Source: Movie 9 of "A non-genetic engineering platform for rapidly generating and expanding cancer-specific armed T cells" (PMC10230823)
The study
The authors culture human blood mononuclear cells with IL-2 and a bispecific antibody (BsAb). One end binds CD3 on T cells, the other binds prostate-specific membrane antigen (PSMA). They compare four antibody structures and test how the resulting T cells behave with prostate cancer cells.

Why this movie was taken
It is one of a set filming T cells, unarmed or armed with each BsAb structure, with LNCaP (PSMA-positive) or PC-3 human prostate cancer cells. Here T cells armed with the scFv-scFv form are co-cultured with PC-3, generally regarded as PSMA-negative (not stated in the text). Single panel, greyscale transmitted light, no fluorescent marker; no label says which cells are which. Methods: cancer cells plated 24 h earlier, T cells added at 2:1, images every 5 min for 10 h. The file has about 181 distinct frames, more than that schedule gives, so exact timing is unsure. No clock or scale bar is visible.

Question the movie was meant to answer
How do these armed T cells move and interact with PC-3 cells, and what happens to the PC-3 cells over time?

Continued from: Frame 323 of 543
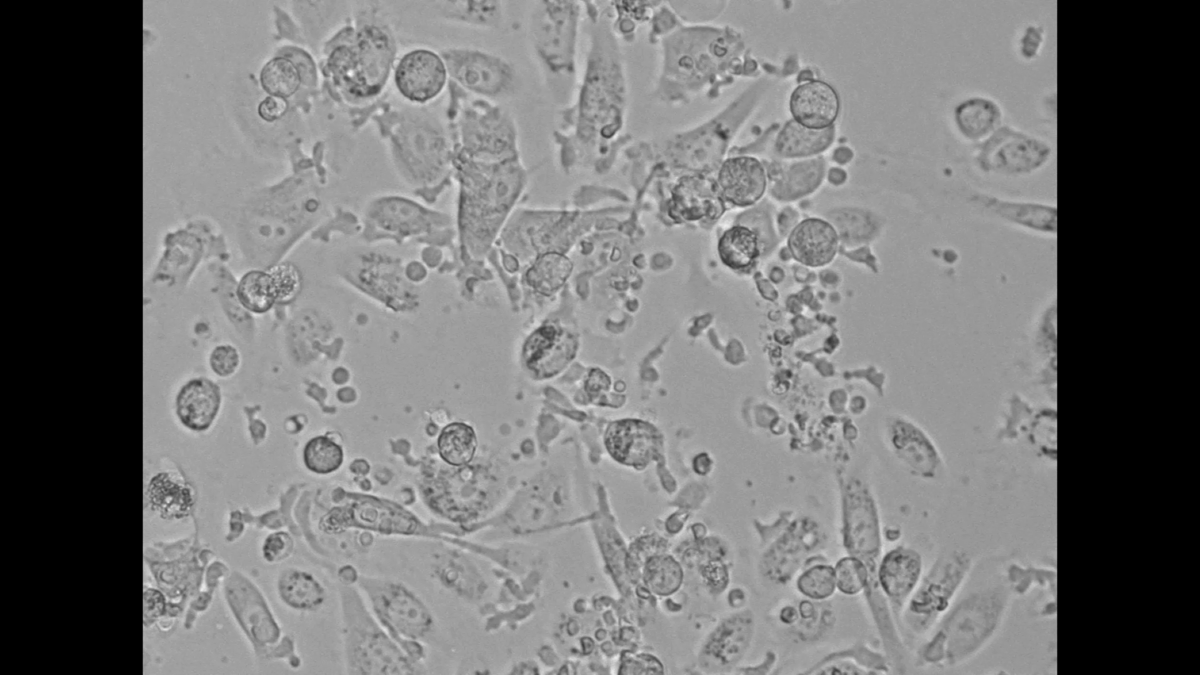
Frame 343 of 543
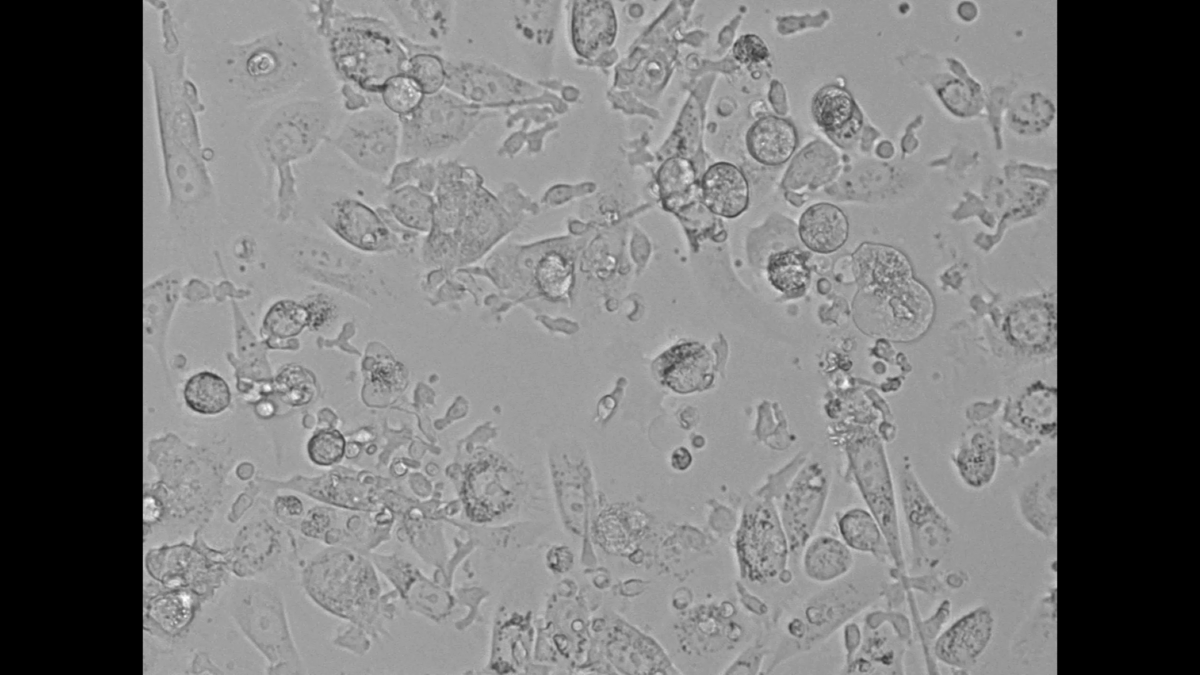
The PC-3 population is still dividing while dead cells build up around it. In the upper clump, a smooth sphere holds its shape for most of the interval, then is replaced by two smaller touching spheres, fitting mitosis with a large granular cell alongside. The earlier pair beside the long spindle flattens into ovals, as daughters do when they re-form adhesions, which strengthens the division reading.

A pale, two-lobed body with granular contents and thin, distended membranes appears abruptly near the rounded PC-3 cells. This ballooning fits necrosis, primary or after apoptosis, as membrane integrity fails. No swelling precursor is seen there, so it probably drifted in, and T cell killing cannot be assigned.

The lumpy cell shows a smooth, rounded outline once small cells shift, making overlying T cells likelier than early blebbing. Its spherical partner stays intact. The dark ball nearby becomes more ragged and granular, possibly dying, while its pale neighbour remains spread. Crawling T cells still leave most touched targets intact.

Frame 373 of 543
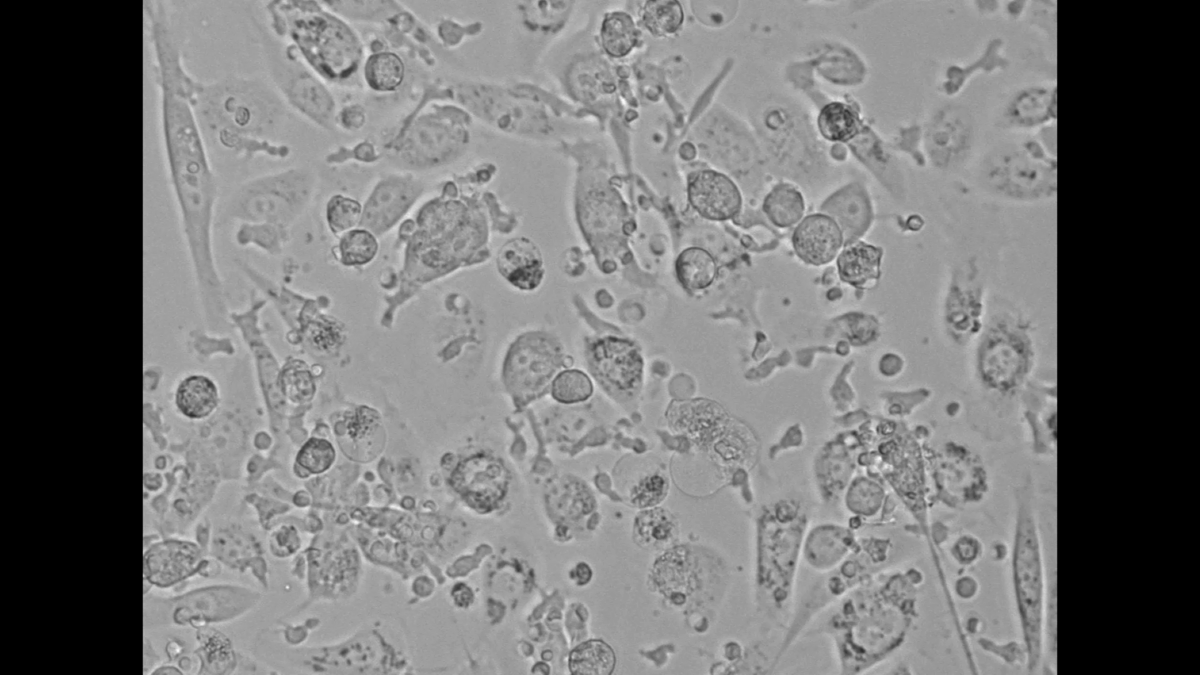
The tumour layer keeps dividing while cells that are already dead decay around it. Beside a large granular PC-3 cell, an oval neighbour rounds up, holds a large sphere for five images, then gives two smaller touching spheres, fitting mitosis and cytokinesis despite T cells nearby. Another sphere in the central group flattens steadily into a broad cell without visible division, so it was only loosely attached.

In the lower clump, a granular body that stays put already carries thin, clear membrane lobes at the start, and these fill out into one rounded balloon. Its membrane had therefore failed earlier, and what shows now is slow osmotic swelling of a corpse whose killer is unknown. A second ballooned body arrives beside it without a precursor. The two-lobed body shifts abruptly toward the centre, supporting a loose, drifting corpse.

The dark ragged ball becomes angular without recovering, so it is probably dying, yet its pale neighbour contracts and re-spreads. T cells roam and cluster without visibly felling the cells they touch, still consistent with weak antigen-driven killing.

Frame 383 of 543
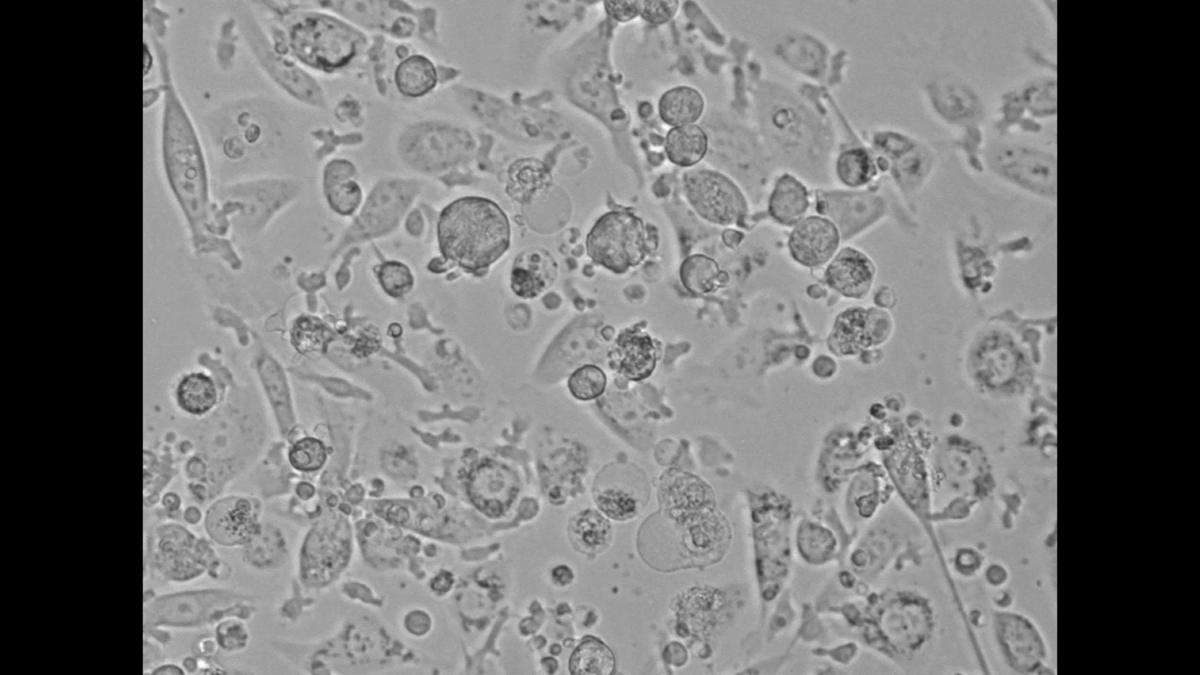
The PC-3 cells lose adhesion in several places, but only one collapse looks clearly like death. Next to a pale, spread neighbour, a granular cell draws in its process, shortens to an oval, then rounds into a dark ball studded with small bulges, fitting apoptotic blebbing. Small cells touch it, so T cell killing is possible, and some bulges may be attached T cells.

The large granular cell instead pulls in its corners and becomes a very large smooth sphere, held to the end. Mitotic entry fits, but no furrow shows, so detachment remains possible. Its two small neighbours separate and become oval or tailed, supporting the earlier division. A central spread cell contracts into a lumpy sphere of uncertain fate.

The angular dark ball regains a smoother, rounded outline, so calling it probably dying was premature.

The ballooned body in the lower clump moves away, as a loose corpse would, and another appears near the large sphere. T cells keep roaming among intact targets, so killing still looks patchy and unassigned.

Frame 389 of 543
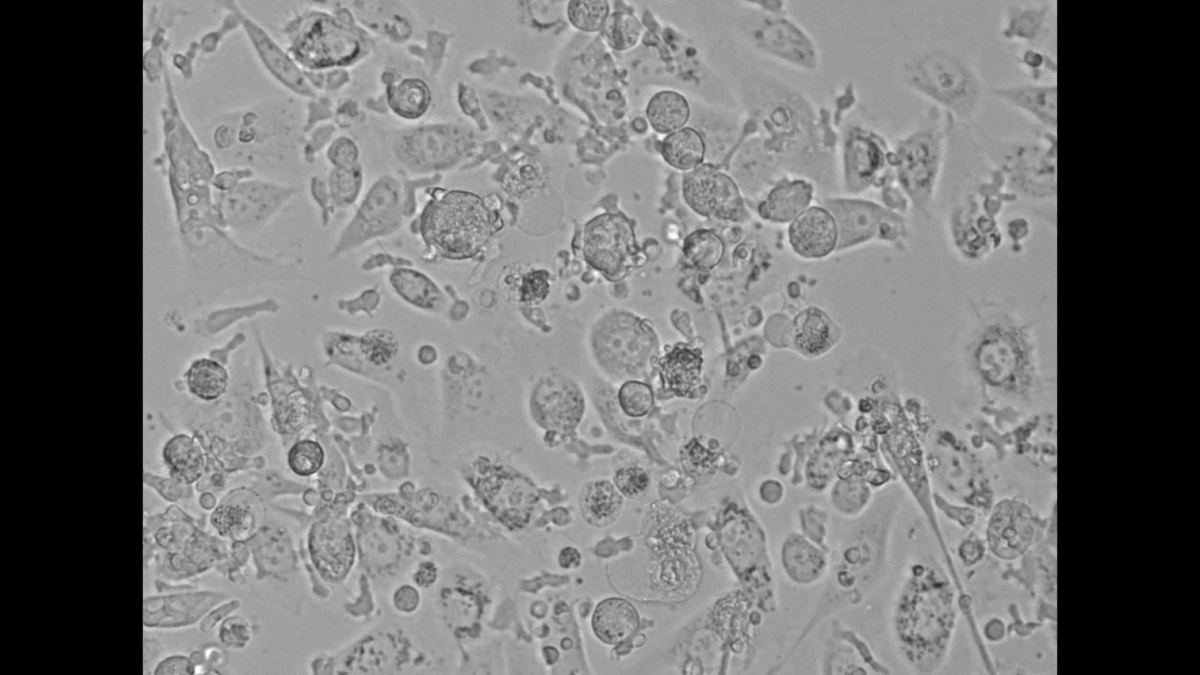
The cells already dying move further into breakdown while living PC-3 cells keep re-attaching. The collapsed dark ball stays densely knobbly and its bulges travel with it, so most are probably apoptotic blebs rather than attached T cells. Its pale neighbour contracts to an oval but keeps a smooth outline and a visible nucleus.

To one side, a compact granular PC-3 cell grows a smooth, clear bulge from its edge, which fits early membrane failure, though a large reversible bleb is possible. The two-lobed corpse loses its crisp membrane and its contents look looser, fitting lysis, although a focus change exaggerates the fading. A ballooned body appears beside it without a precursor and probably drifted in.

The very large sphere and the lumpy one stay round without a furrow, so mitosis remains unproven. A dark round cell with a long process flattens to an oval, and a smaller one elongates. T cells keep crawling among these recovering targets, so their role in the deaths remains unassigned.

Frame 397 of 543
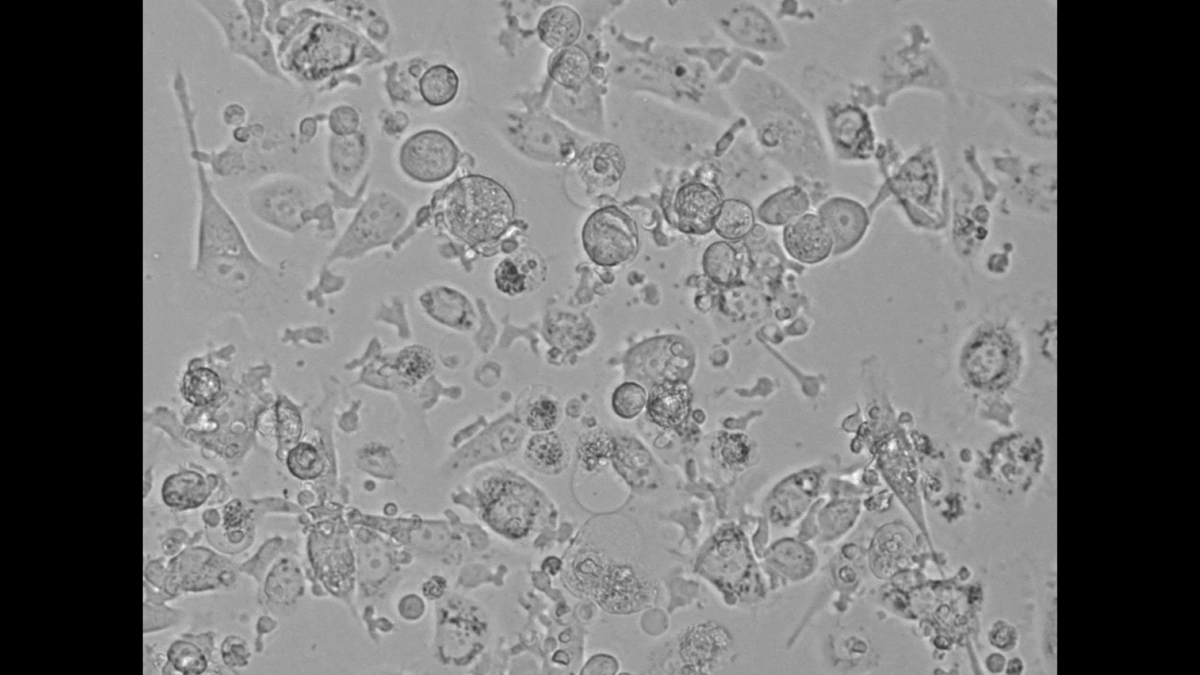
Membrane failure now completes in one PC-3 cell while others round up, some probably for mitosis. The compact granular cell's clear bulge swells into a thin balloon, then disappears, leaving a smaller granular body with a faint rim. This favours osmotic swelling and lysis over a reversible bleb; no T cell clearly initiates it.

The knobbly apoptotic ball loses most of its projecting blebs and turns coarsely granular, fitting later breakdown. Its pale neighbour re-spreads against it, with clear round inclusions that could be vacuoles or overlying material. The two-lobed corpse again shows a sharp balloon, so its earlier fading was mainly focus rather than lysis.

The previously lumpy sphere becomes smooth with a pale band across it, and the very large sphere shows a fainter one. A metaphase plate is plausible, but neither cell has furrowed. The spread cell beside the very large sphere rounds up separately, so it is not a daughter. T cells keep changing position around intact cells, without clear antigen-driven killing.

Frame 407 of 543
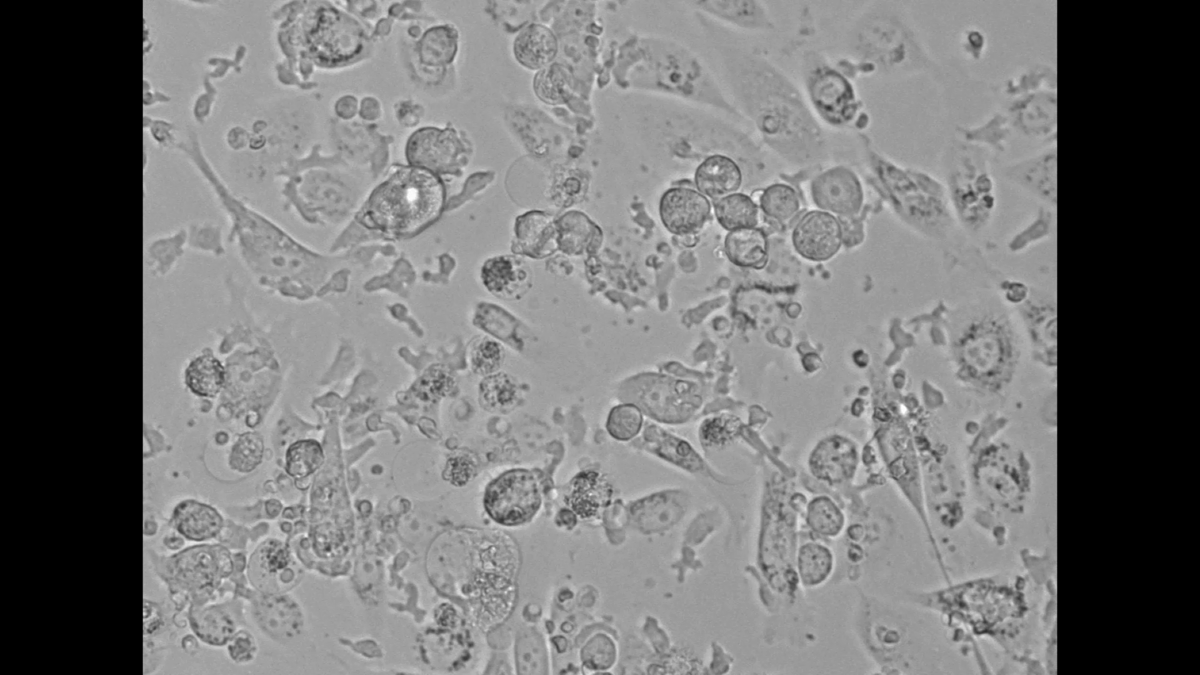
One of the proposed mitoses now completes. The PC-3 sphere with the clear band bulges at one end, becomes two overlapping lobes, then separates into two touching cells of similar size. This fits cytokinesis and strengthens the metaphase reading of that band. The very large sphere stays undivided, its outline turning oval over a spread neighbour, so its mitosis remains unproven.

The knobbly ball's fate is less certain. It turns pale and angular over several images, and an intact spindle cell then occupies its place. Either it re-attached, so my firm apoptotic reading was premature, or it detached and exposed a cell beneath. The dark granular body close by was there before the ball disappeared, so it cannot be the detached ball and does not settle the matter.

Other tumour cells keep remodelling: a large granular cell contracts into a sphere while another near a pair of rounded cells stretches into a spindle. The two-lobed corpse drifts on with its balloon intact. T cells roam among dividing and rounded targets without a clear kill, consistent with weak antigen-driven engagement.

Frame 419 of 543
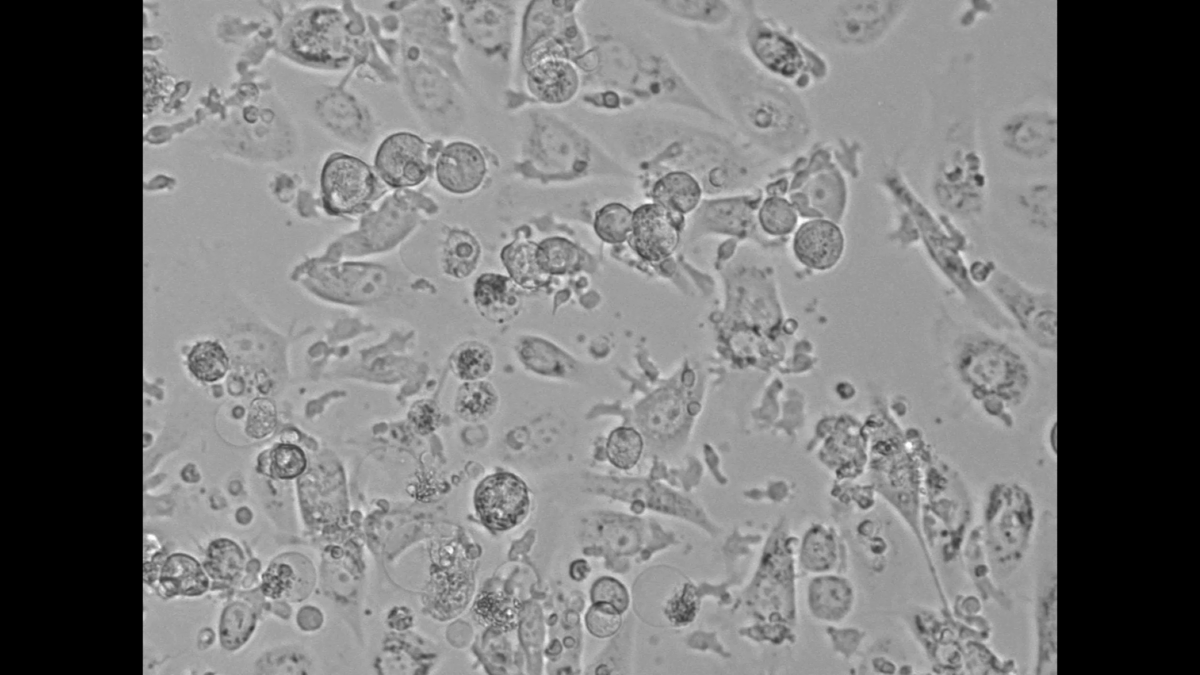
The very large PC-3 sphere finally divides, while two cells already dying nearby lose membrane control. By the next image the sphere has become two smaller touching spheres, which stay together to the end. This resolves the earlier uncertainty in favour of mitosis, despite T cells close by.

Beside the central spindle, a dark granular body puts out a clear balloon that enlarges over several images as the body drifts away. A second, next to the large granular sphere, develops clear bulges and then a similar balloon. Both started as compact granular bodies, so water entry through a failing membrane, probably late after apoptosis, fits well. No T cell visibly starts either one.

The spread cells around them form angular lamellae and keep visible nuclei, so lysis does not visibly harm neighbours. One rounded granular PC-3 cell by the long spindle turns ragged and multi-lobed with small cells against it. T cell attack is possible there, but overlying T cells or blebbing are not excluded.

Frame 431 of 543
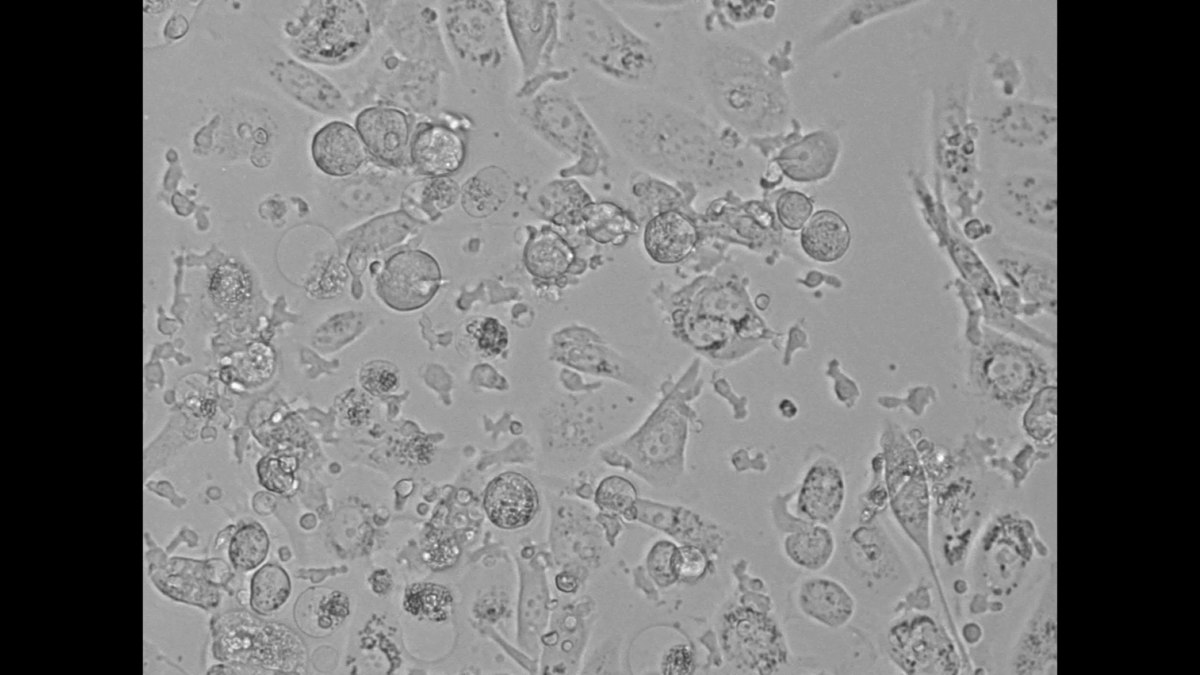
Tumour cells keep changing adhesion while dead material breaks down, mainly around the lower clump. Below the upper trio of spheres, a spread PC-3 cell shortens to an oval, then becomes a large smooth sphere without blebbing. Mitotic entry fits, but there is no furrow yet, so detachment remains possible. In the central group, two smooth spheres hold their shape, then turn angular late in the interval, fitting renewed adhesion beside a granular sphere that stays round.

The ragged, multi-lobed cell by the long spindle becomes smooth, leaves its neighbour and settles as an oval near two other small cells. Its lumps were therefore probably overlying T cells or reversible blebs, not a lethal attack.

In the lower clump, a compact granular body loosens into scattered granules, fitting disintegration of a corpse. The spread cell beside the dark round cell contracts, turns lobed, then loses its clear outline among vesicles. It may be dying, but overlying debris is not excluded. T cells crawl throughout, with no clear kill.

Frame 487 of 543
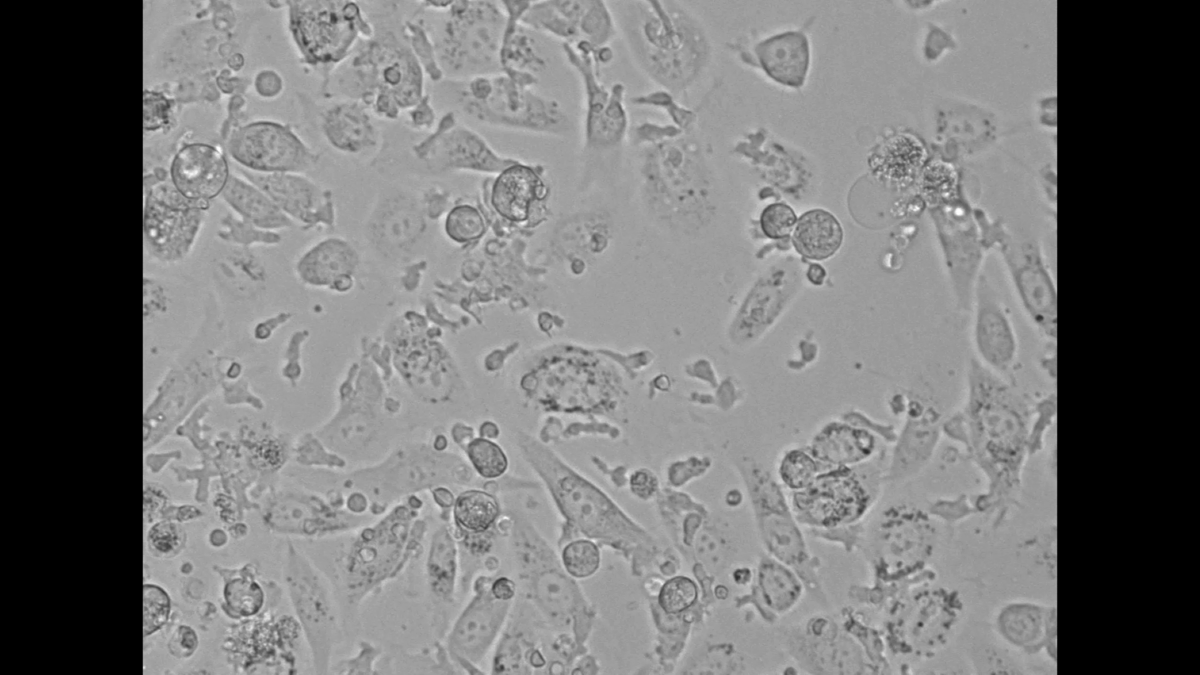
Division now dominates the PC-3 layer's changes, even as corpses accumulate. The large smooth sphere below the former trio is replaced by two smaller touching spheres, which resolves the earlier doubt in favour of mitosis, and one image later a sphere from that trio also becomes two. The trio's other two members, daughters of the very large sphere, flatten and elongate as they regain adhesion. In the lower clump, a large granular sphere lengthens into two overlapping bodies, probably a third division.

Also in the lower clump, two adjoining oval cells re-spread over a few images. A rounded cell near the centre grows a tail and probably becomes the large spindle seen there at the end.

As loose bodies leave the lower clump, spread cells with visible nuclei appear among them, so overlying debris may have exaggerated the possible death noted earlier. One granular body stays amid scattered granules and gradually fades, fitting slow corpse breakdown. T cells gather beside it only late, so they are unlikely to have caused it. Ballooned corpses appear abruptly elsewhere, probably by drifting.

The unequal pair of spheres near open ground stays round without blebbing or dividing while T cells change position nearby, again without a clear kill.

